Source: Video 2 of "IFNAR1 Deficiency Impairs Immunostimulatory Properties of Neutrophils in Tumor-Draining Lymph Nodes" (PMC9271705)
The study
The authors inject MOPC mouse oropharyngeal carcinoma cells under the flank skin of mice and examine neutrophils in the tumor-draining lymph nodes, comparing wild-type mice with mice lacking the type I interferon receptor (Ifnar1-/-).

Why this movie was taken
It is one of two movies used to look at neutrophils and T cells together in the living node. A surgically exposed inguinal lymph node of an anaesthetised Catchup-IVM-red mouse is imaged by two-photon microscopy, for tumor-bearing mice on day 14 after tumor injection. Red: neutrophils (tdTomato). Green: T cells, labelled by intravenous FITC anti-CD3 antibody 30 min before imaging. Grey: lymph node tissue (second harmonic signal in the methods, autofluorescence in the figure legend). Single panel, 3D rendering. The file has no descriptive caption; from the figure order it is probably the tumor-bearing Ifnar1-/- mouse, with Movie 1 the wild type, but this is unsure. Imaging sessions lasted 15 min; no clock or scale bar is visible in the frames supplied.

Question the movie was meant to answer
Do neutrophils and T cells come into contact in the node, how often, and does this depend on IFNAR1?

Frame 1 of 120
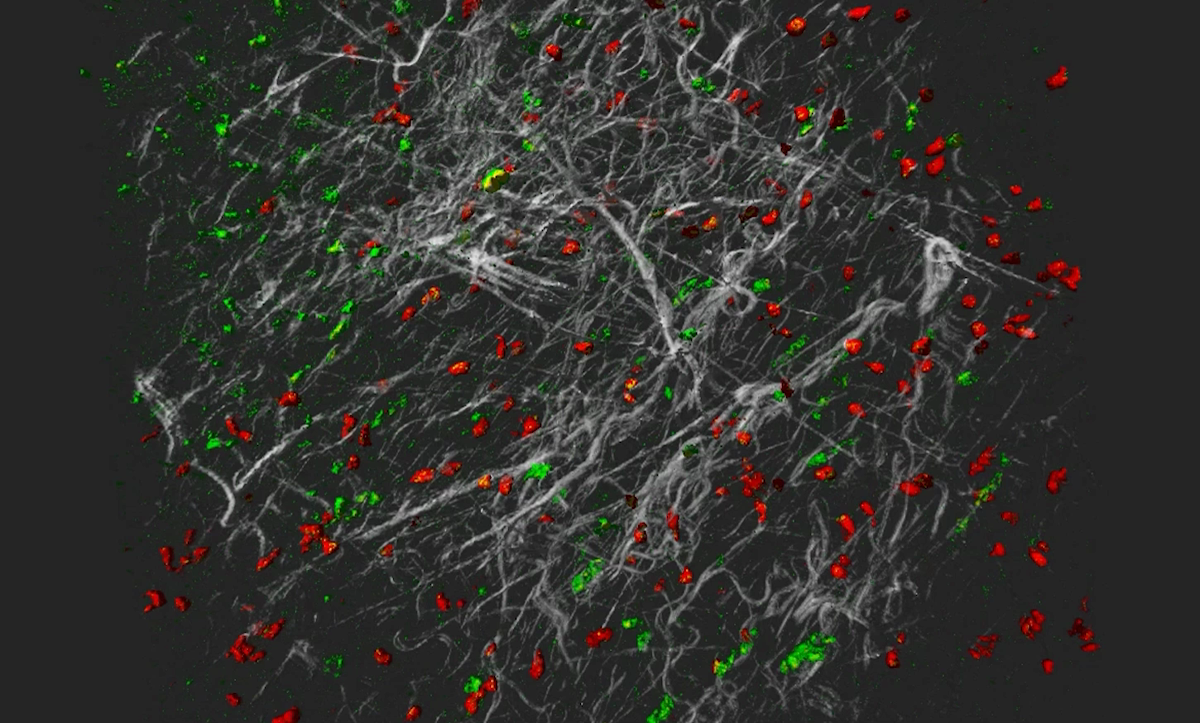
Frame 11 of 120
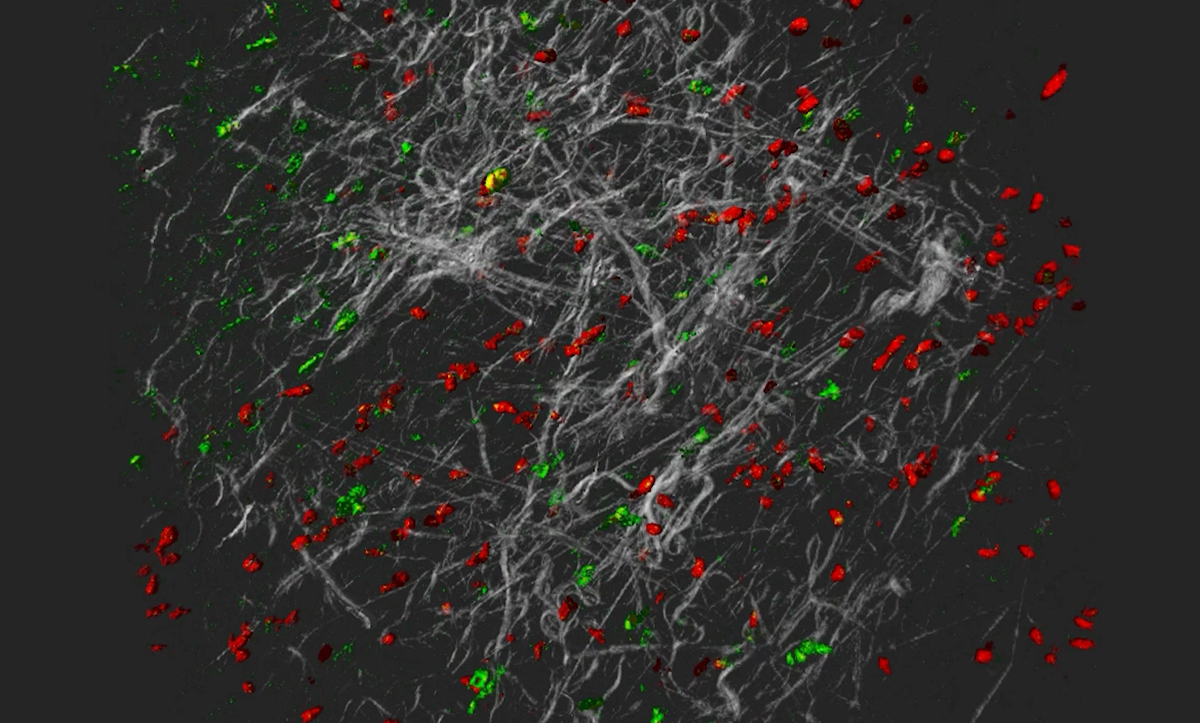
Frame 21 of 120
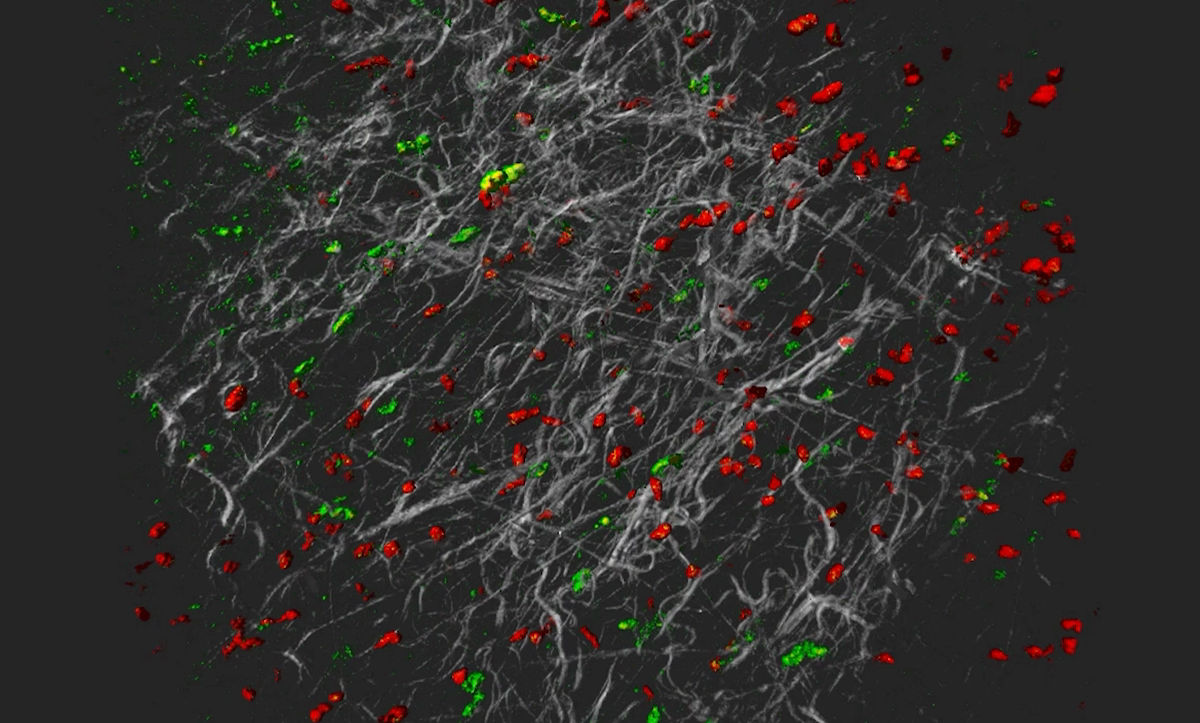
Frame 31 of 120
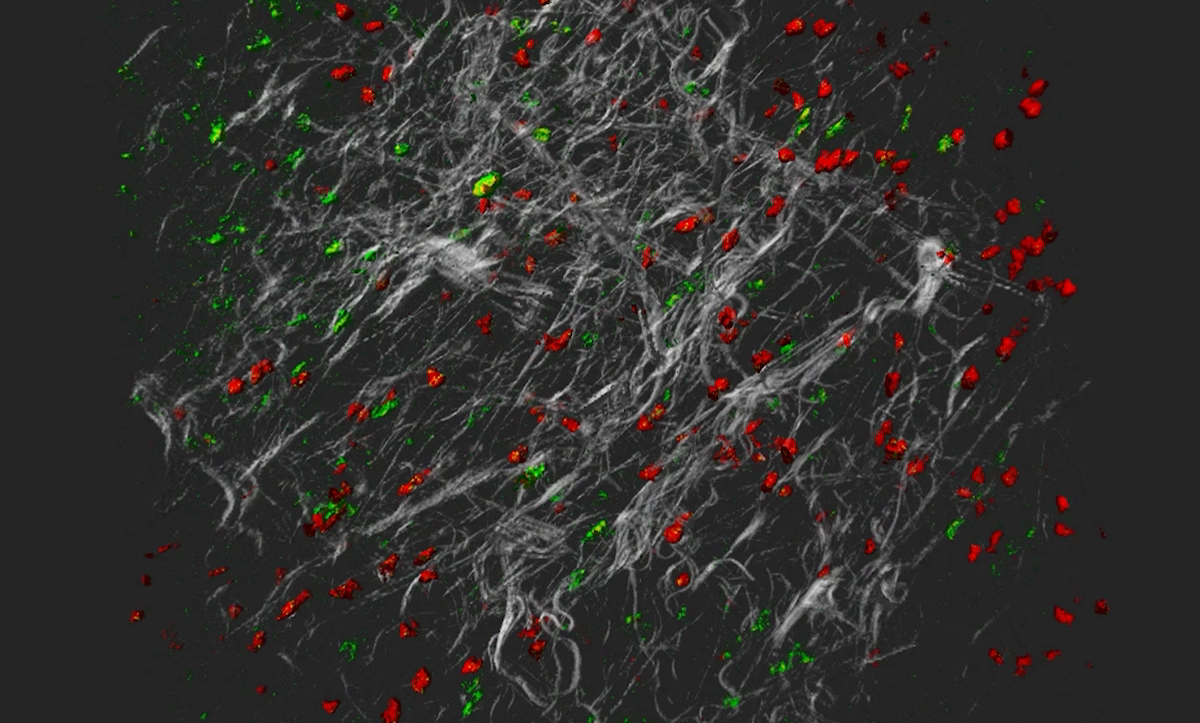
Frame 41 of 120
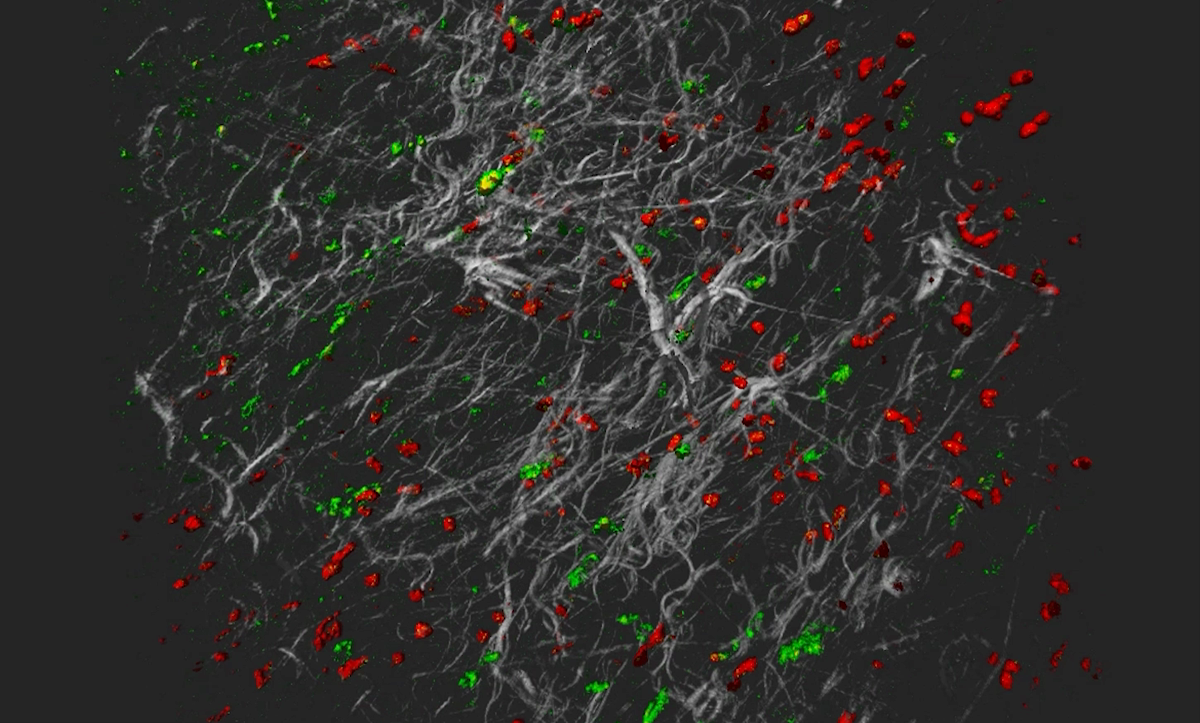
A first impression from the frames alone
Many 'T cells' do not behave or look like T cells: they are anchored, granular and often too large. Frames show: many larger anti-CD3-labelled bodies keep their places from volume to volume while neutrophils around them change. Many look granular or lobed, and the largest span two to four neutrophil lengths. Established knowledge: node T cells usually crawl briskly and are no larger than neutrophils. Inference: part of this population may be sessile macrophages or dendritic cells that captured the intravenous antibody through Fc receptors, or T cells arrested or clustered by CD3 crosslinking. If so, neutrophil 'T-cell contacts' scored in this assay would partly be contacts with phagocytes, which affects the movie's main question.

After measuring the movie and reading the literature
Most cells labelled as T cells stay put
In both movies of a tumour-draining lymph node, about four in five green detections counted as T cells sit at a spot that is green in most time points, while neutrophils move past them; whether these fixed bodies are stalled T cells or other cells holding the dye cannot be told from the movies.

The movie asks how often neutrophils meet T cells in a tumour-draining node. T cells are defined only by intravenous FITC anti-CD3. The first reader said many of them are anchored, granular and too large, and perhaps phagocytes. The decisive test of identity, with isotype antibody or genetically marked T cells, cannot be done here, so identity and cause stay untested.

Anchoring is real. After removing tenfold frame repeats and registering on the grey channel, 361 of 456 green detections lie at a site that is green in at least 7 of the other 11 volumes, against 57 of 1378 neutrophil detections. In Video_1 the figures are 135 of 168 and 0 of 298. Randomly shifted volumes gave no anchored site in 20 runs. Crawling by one neutrophil length per volume would have been detected. A minority, 21 of 456 and 13 of 168, are at rarely occupied sites and may move, and recovery at the longest lag falls to 22-33% in the main movie, still above 4% chance.

Granularity holds for the main movie, though Video_1 contains smooth spheres. 'Often too large' fails: only 2 of 38 sites reach two neutrophil lengths.

No clock is shown. Neutrophils lose their places within one movie step, so the steps are probably long enough for T cells moving at 10-15 µm/min to be seen moving; that is inference.

Two explanations remain close: T cells halted by anti-CD3, and sessile phagocytes holding antibody or fluorescing themselves. Mixed colours in Video_1 favour some of the second; near-normal size and mostly pure-green signal in the main movie fit the first. The fibre-rich field may also simply hold few T cells.

Fig 4B very likely shows the Video_1 field, by visual match. Its one arrowed contact is with a body present in all 12 volumes, dual-coloured and 2.8 times the median neutrophil area. Projected touching does not exceed a time-shuffled expectation, for anchored bodies or others, though occlusion weakens this test.

Which movie is which genotype is unresolved: the Fig 4B match makes Video_1 Ifnar1-/-, but the main movie's higher neutrophil count fits the Ifnar1-/- result in Fig 1.

The paper shows this immobility in Fig 4B but does not comment on it in the passages read. Antibody-induced arrest and antibody capture are established ideas. This is a caution about what was counted, not evidence that the IFNAR1 difference is wrong.

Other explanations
1. T cells arrested by anti-CD3, about 0.38. For: ordinary size of 36 of 38 sites by length; slowing on TCR engagement is established; Fc-dependent crosslinking by anti-CD3 is established. Against: lobed shapes, mixed colours, a few outsize bodies. Untested.
2. Autofluorescent, dying or debris-laden bodies mainly unrelated to antibody, about 0.12. For: yellow spheres in Video_1. Against: mostly pure green in the main movie.
3. Antibody on vessel wall or perivascular cells, about 0.05. For: elongation. Against: neutrophils are elongated on the same axis; spheres in Video_1.
4. Artefact, about 0.03. Repeats removed; randomised volumes give 0 anchored sites in 10 of 10 runs. Too-fast sampling is contradicted by neutrophils losing their places in one volume interval. Smoothing/threshold changes after volume 4 of Video_1 can alter colour but not fix positions.
FITC bleed-through poorly explains the yellow in Video_1, since pure-green and yellow bodies coexist, but rendered brightness may saturate.

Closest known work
Nearest opened: PMC4459086 - naive node T cells average 10-15 µm/min and slow on TCR engagement; same technique, no i.v. anti-CD3 label. Left as new: the count showing that bodies marked by i.v. FITC anti-CD3 are mostly fixed in two movies where they were scored as T cells.
PMC9271705 (opened; source): same data, motion of T cells not discussed in the passages read.
PMC2646398 (opened): Fc-dependent crosslinking by anti-CD3; no imaging.
PMC6754587 (opened): node neutrophils crawl at 5.8 µm/min and contact dendritic cells briefly; no anti-CD3.
PMC4358226 (opened): two-photon of tumour-draining nodes, macrophages recognised by autofluorescence; no anti-CD3.
PMC3365896 (opened): cells scored as CD169+ macrophages in suspension are often lymphocytes with macrophage blebs; an identity error in the opposite direction.
PMC5017864 (opened): motile innate-like lymphocytes near sinus macrophages; different label.
PMC8231499 (not opened, abstract opening only): lymph-derived neutrophils lodge in subcapsular and medullary sinuses.

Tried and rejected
General oversize: rejected (2 of 38 by length). Drift: about 30 px in x corrected before measuring. Duplicate frames: 12 independent volumes used. Chance overlap: 0 anchored sites in 20 randomised runs. Excess red-green contact, or preference for anchored bodies: none found. Autofluorescence as sole cause in the main movie: not favoured. Reversed genotype order: considered; evidence conflicts. Ten literature searches found no report of this label problem in nodes.

